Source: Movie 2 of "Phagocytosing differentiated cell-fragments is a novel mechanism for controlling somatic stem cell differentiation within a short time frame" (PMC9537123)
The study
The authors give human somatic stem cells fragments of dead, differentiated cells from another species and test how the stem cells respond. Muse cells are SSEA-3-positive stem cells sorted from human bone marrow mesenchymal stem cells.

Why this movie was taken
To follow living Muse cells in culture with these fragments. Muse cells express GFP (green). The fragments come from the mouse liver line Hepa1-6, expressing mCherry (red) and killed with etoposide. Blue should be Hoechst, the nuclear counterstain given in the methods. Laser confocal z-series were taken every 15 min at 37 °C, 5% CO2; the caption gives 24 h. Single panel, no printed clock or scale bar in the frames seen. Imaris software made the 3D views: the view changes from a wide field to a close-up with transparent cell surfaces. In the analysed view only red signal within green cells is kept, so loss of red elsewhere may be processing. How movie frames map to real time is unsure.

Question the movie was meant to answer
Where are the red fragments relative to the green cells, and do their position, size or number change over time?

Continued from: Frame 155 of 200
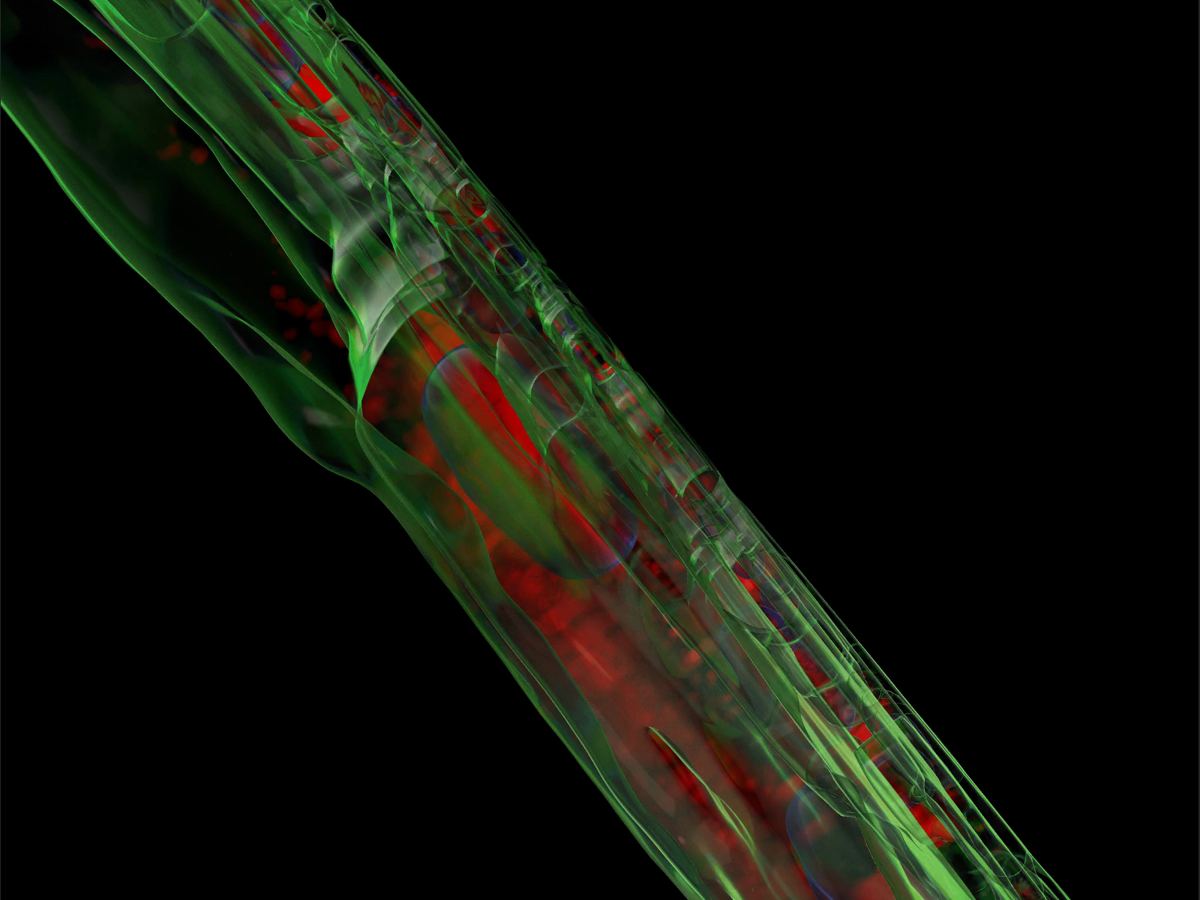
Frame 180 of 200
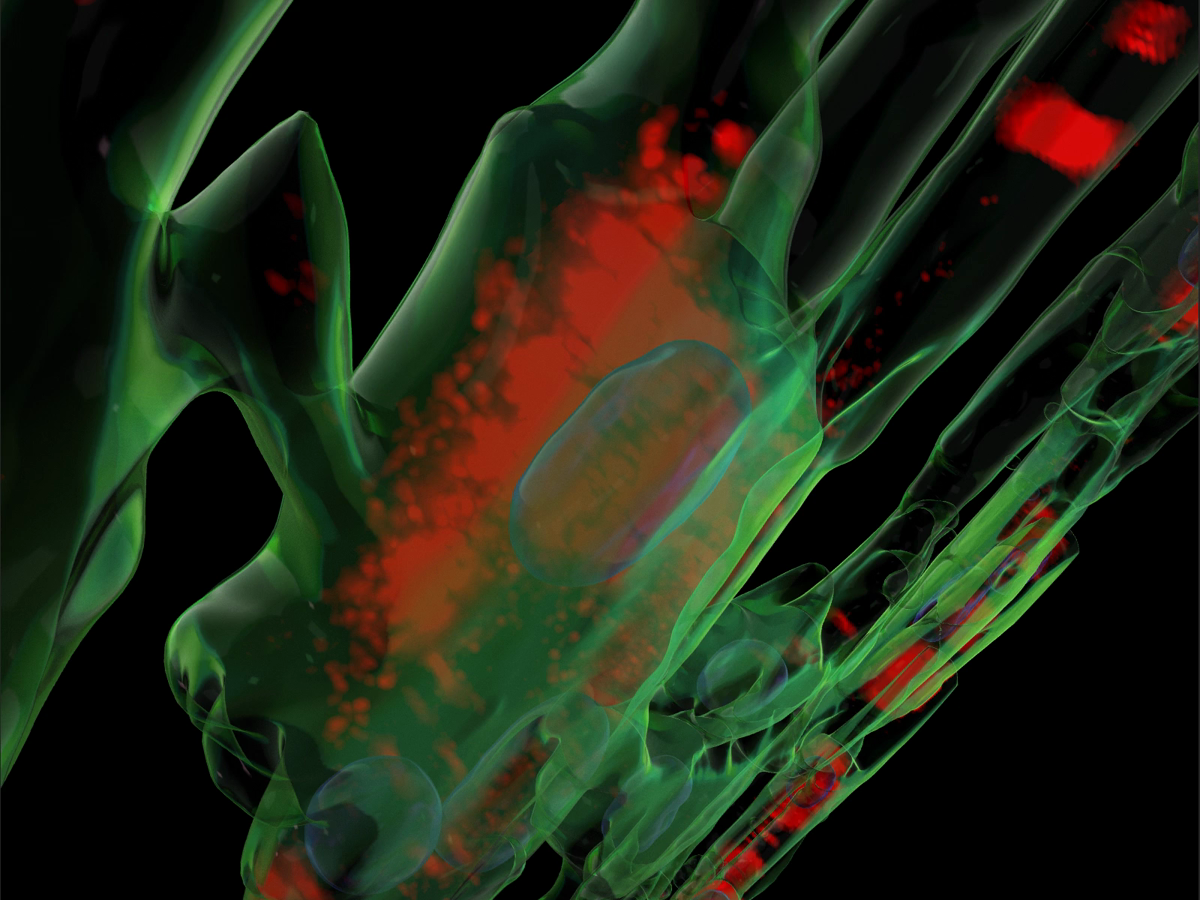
The Muse cells are still held at one moment. The view passes through edge-on and opens onto the sheet's opposite face, shown by the mirrored order of the two cells, then tilts again, so the late dimming of mCherry under a GFP haze is rendering, not digestion.

From this side, the central cell's cargo keeps the same pattern: packed on one flank of the nucleus, thinning to separate round grains, with lobed margins nearly empty. The dense masses persist face-on, so tilt blur alone does not explain them; crowded phagolysosomes remain likely, though overlap in depth is possible. A cargo-poor gap again separates the elongated cloud, supporting two cells.

Near edge-on, mCherry runs as a strip along one side of the central nucleus; face-on, it spreads over the nucleus in patches with dark gaps between them. A layer of cargo against one nuclear face would do this, again favouring a perinuclear position.

Large blocks appear within a neighbour's long GFP-bounded process. If truly inside, my split between internalised small cargo and tethered large cargo is too simple.

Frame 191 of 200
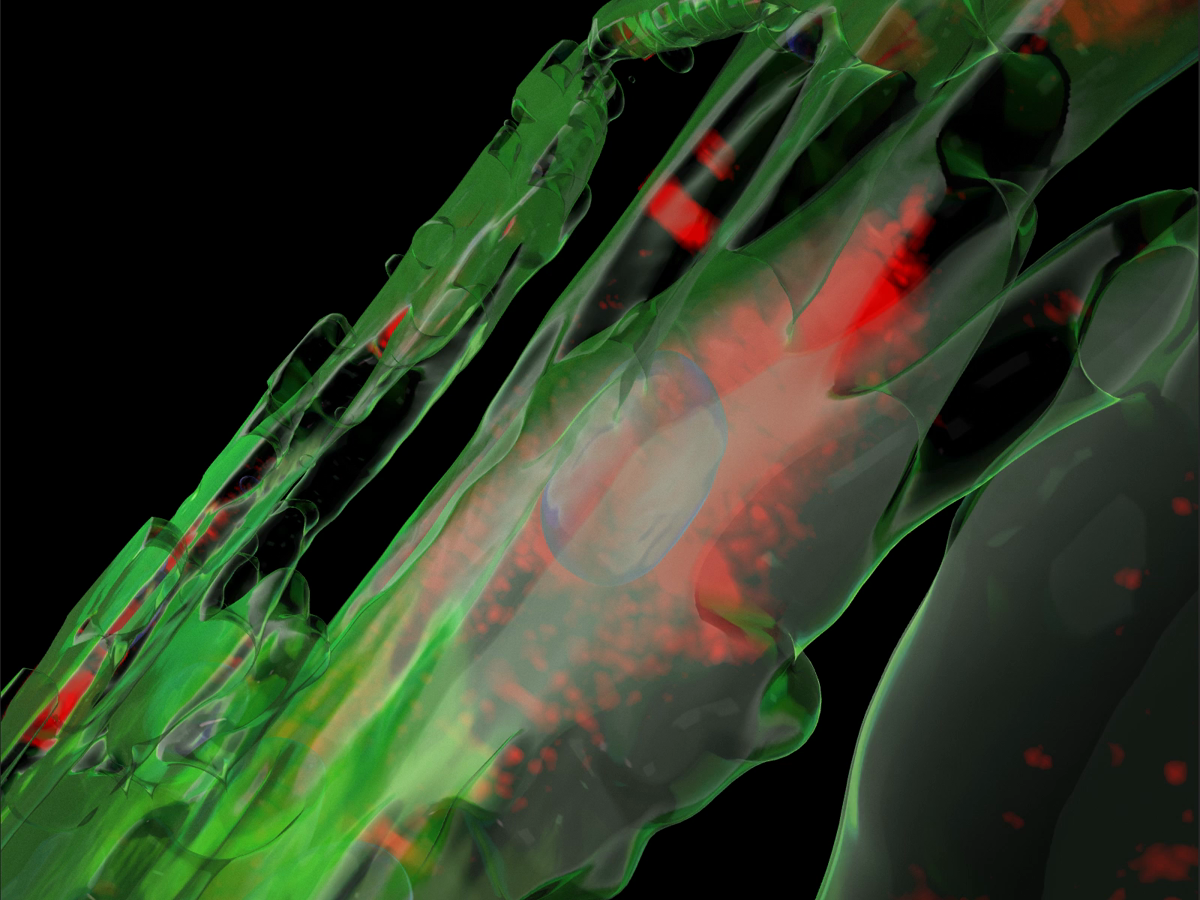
The Muse cells are still held at one moment. The view turns through edge-on and opens onto the sheet's other face again, so the paling of mCherry under a greyish haze is rendering, not digestion.

Edge-on, the central cell's cargo collapses into a narrow streak in the same thin layer as its nucleus and continues past the nuclear ends, between GFP surfaces. Phagosomes packed into the shallow cytoplasm of a flattened cell would look like this, although filtering has already removed mCherry outside GFP. Face-on, dense cargo again gives way to separate grains and nearly empty lobes, so that gradient does not depend on viewing side.

The blocks in the neighbour's process stay between its GFP surfaces from both sides, which favours a position inside. Their straight, parallel edges suggest stretching between z-slices, however, so I gave their size too much weight against the small-versus-large split. The broad cell alongside holds only sparse, scattered pieces, adding to the evidence for uneven loading.

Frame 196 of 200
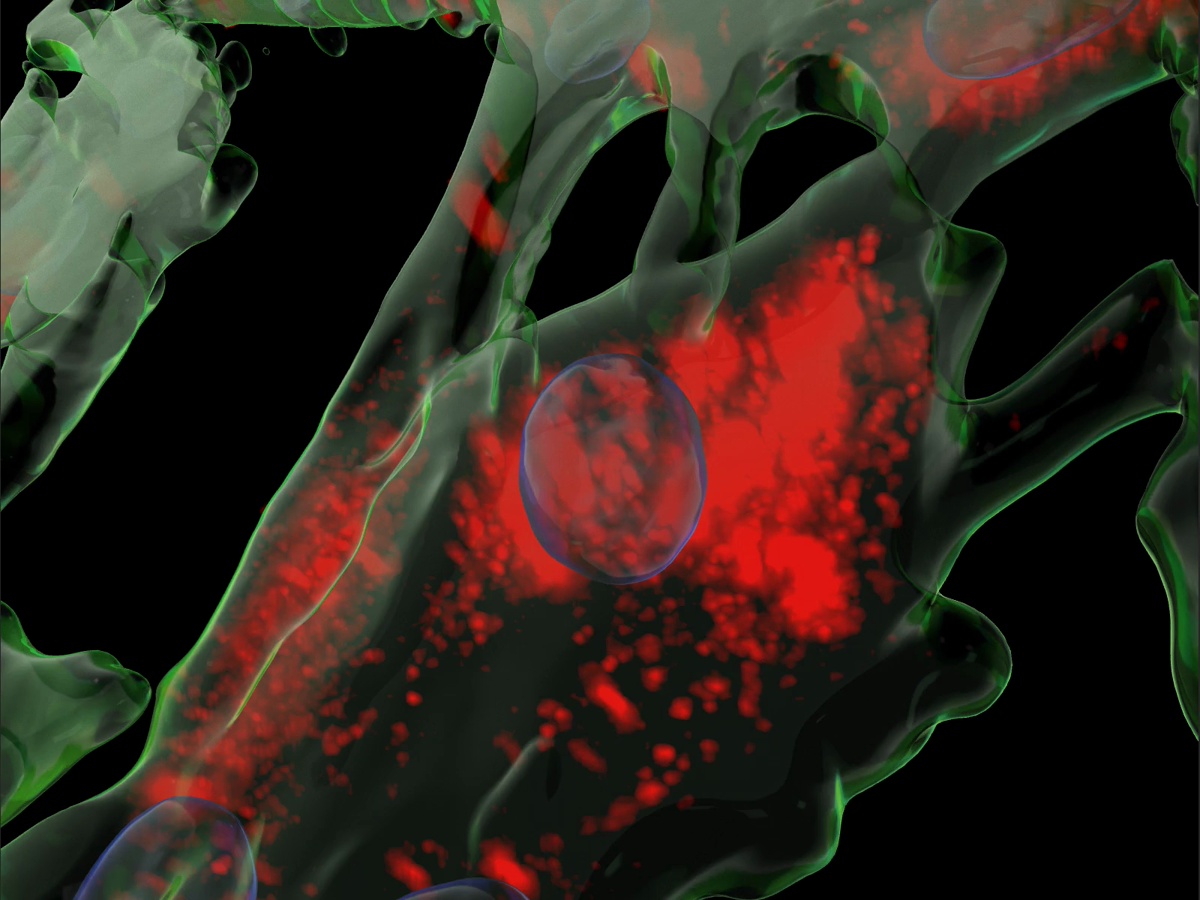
The Muse cells are still held at one moment. The view swings from a steep tilt back toward face-on, so the brightening mCherry is haze clearing from the cargo, not new uptake.

The central cell's cargo again resolves into dense masses on one flank of the nucleus and separate round grains further out, with a few larger oblong pieces among them. Many small phagolysosomes around a few less-processed fragments would probably look like this, but a single time point cannot show breakdown. The mCherry across the nucleus becomes mottled, leaving a nearly clear crescent along one rim. Such an offset fits cargo above or below the nucleus, not inside it.

The blocks in the neighbour's process shorten and lose their straight edges as the tilt eases, supporting stretching between z-slices. The ridge now crosses the elongated cloud with grains on both sides. While the view is tilted, that fits an upper border seen displaced over cargo deeper in the same cell, so it does not show that the cloud spans two cells.

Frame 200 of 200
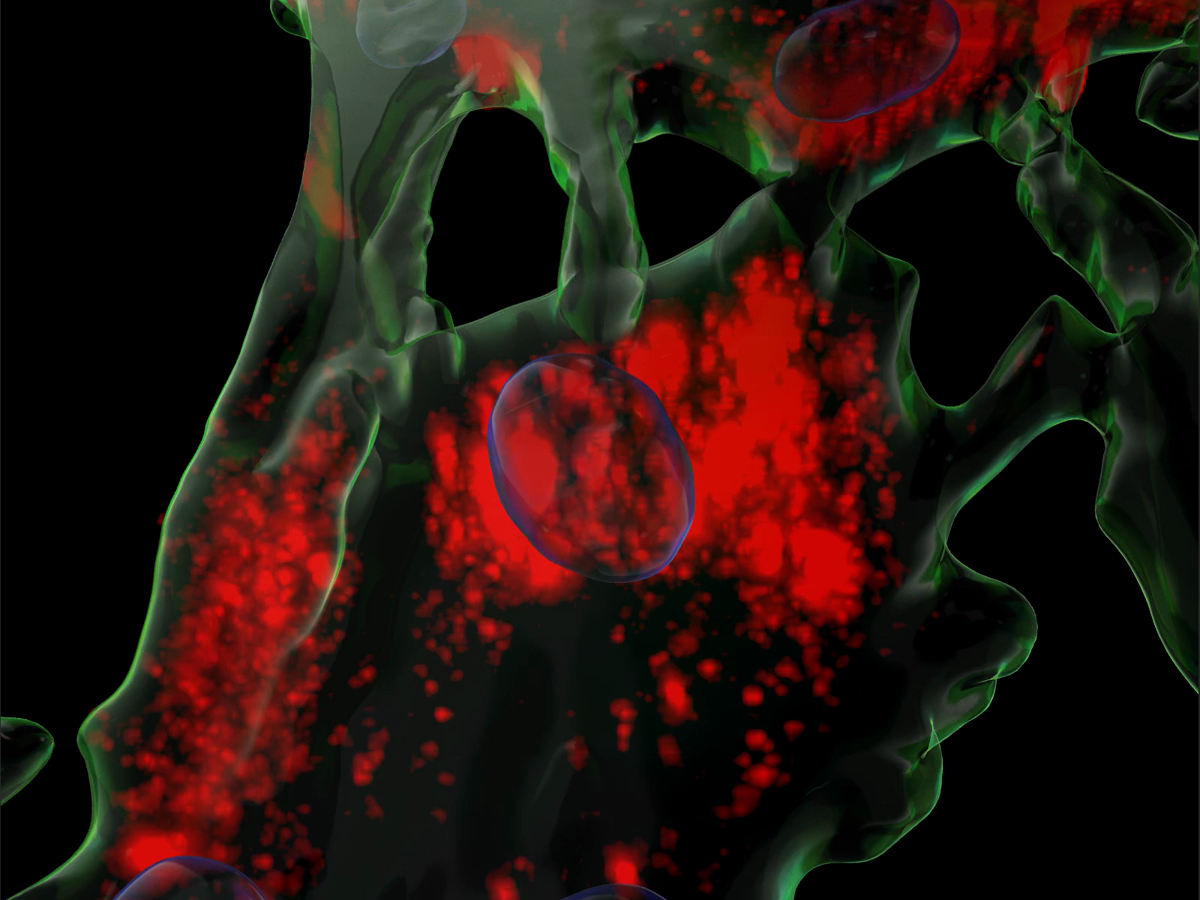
The Muse cells are still held at one moment, and the view finishes its turn toward face-on, so the clearing haze and sharper mCherry are not new uptake or digestion.

The spindle-shaped cell's cargo resolves into many small, separate grains filling its GFP-bounded body above the nucleus, as numerous individual phagosomes or lysosomes would. Its ridge swings to the cloud's inner edge, beside a cargo-poor gap, where the border with the central cell should lie. This completes the shift expected of an upper border seen displaced when tilted.

Dark gaps open through the central cell's dense cargo, so tilt exaggerated its fusion, though solid masses remain. mCherry shifts across the nucleus, moving the clear crescent from one rim toward the other. That parallax puts cargo at a different depth, above or below the nucleus.

Overall, the movie supports uptake of small fragments into perinuclear cytoplasm, with uneven loading, but does not demonstrate their digestion.

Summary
Muse cells crawl over and collect mCherry-carrying debris from dead hepatoma cells, apparently engulfing the small pieces. Muse cells are reported to sense phosphatidylserine on dying cells and to use receptors such as CD36 and integrin beta-3 (PMC11983611). In other phagocytic cells, actin-driven membrane then wraps debris and lysosomes digest it. None of these steps is labelled here.

In frame 1, Muse cells were spread and many debris pieces were compact, some free and some on cells. Through frames 15–101, crawling cells captured, dropped and exchanged coarse pieces, while fine puncta became common and travelled with individual cells. The cells also covered more ground, from over a third of the field to about 60%. By frame 74, one cell's puncta had gathered beside its nucleus as it retracted a process. Cells repeatedly left large debris behind while keeping small cargo.

Live imaging ends at frame 101. Leaving out repeated images, it holds 86 distinct time points, about 21 h at 15 min each, so the stated 24 h is only roughly matched. Later frames show one held moment: GFP is made transparent at frame 109, mCherry outside GFP is removed at frame 118, and close-ups show dense perinuclear puncta in flattened cells.

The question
Largely answered for position, only partly for fate. mCherry area outside Muse cells falls about eightfold during the live part, while area overlapping them rises about 1.8-fold. Overlap alone is weak evidence, because the companion movie with annexin V-pretreated fragments shows a similar shift. The 3D filter separates them: about nine-tenths of bright mCherry area survives here, but only about one-tenth there. Most cargo therefore probably lies within GFP surfaces here, and the contrast fits uptake that needs exposed phosphatidylserine. The two movies differ in cell and debris density, and their filter settings are not known to match.

Fine puncta rise about threefold in number and the typical piece becomes smaller, but coarse pieces do not decline. Breakup, new capture and debris spreading all contribute (frames 15–32). Close-ups favour cytoplasm above or below nuclei (frames 155, 171, 200). Visible mCherry rises overall, so net loss, and digestion, is not shown.

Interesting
1. Muse cells may keep small cargo but only tether large debris. One round fragment, about a nuclear length across, was held by a succession of Muse cells and ended bare and nearly full-sized (frames 1–101). This could reflect a size limit on engulfment, or breakage before uptake. Moderately sure, since selective retention recurs at several sites. Test with sized fragments, a pH-sensitive dye to report acidified cargo, and an outside-only antibody against debris.

2. Cells pass coarse debris among neighbours (frames 9–15 and 24–86), so a cell's final load may not reflect its own first captures. Fairly sure of the changes in contact, unsure that internalised cargo is exchanged. Test by mixing two differently labelled Muse populations, loading only one, and tracking cargo with a membrane marker.

3. Neighbours carry very different loads, and cargo often sits on one flank of the nucleus (frames 125, 200). Loading could reflect chance encounters or different uptake capacity; the offset could mark the microtubule-organising centre. Sure of the pattern, unsure of either cause. Test by giving cells equal debris in microwells, and by labelling centrosomes and LAMP1 with and without dynein inhibition.

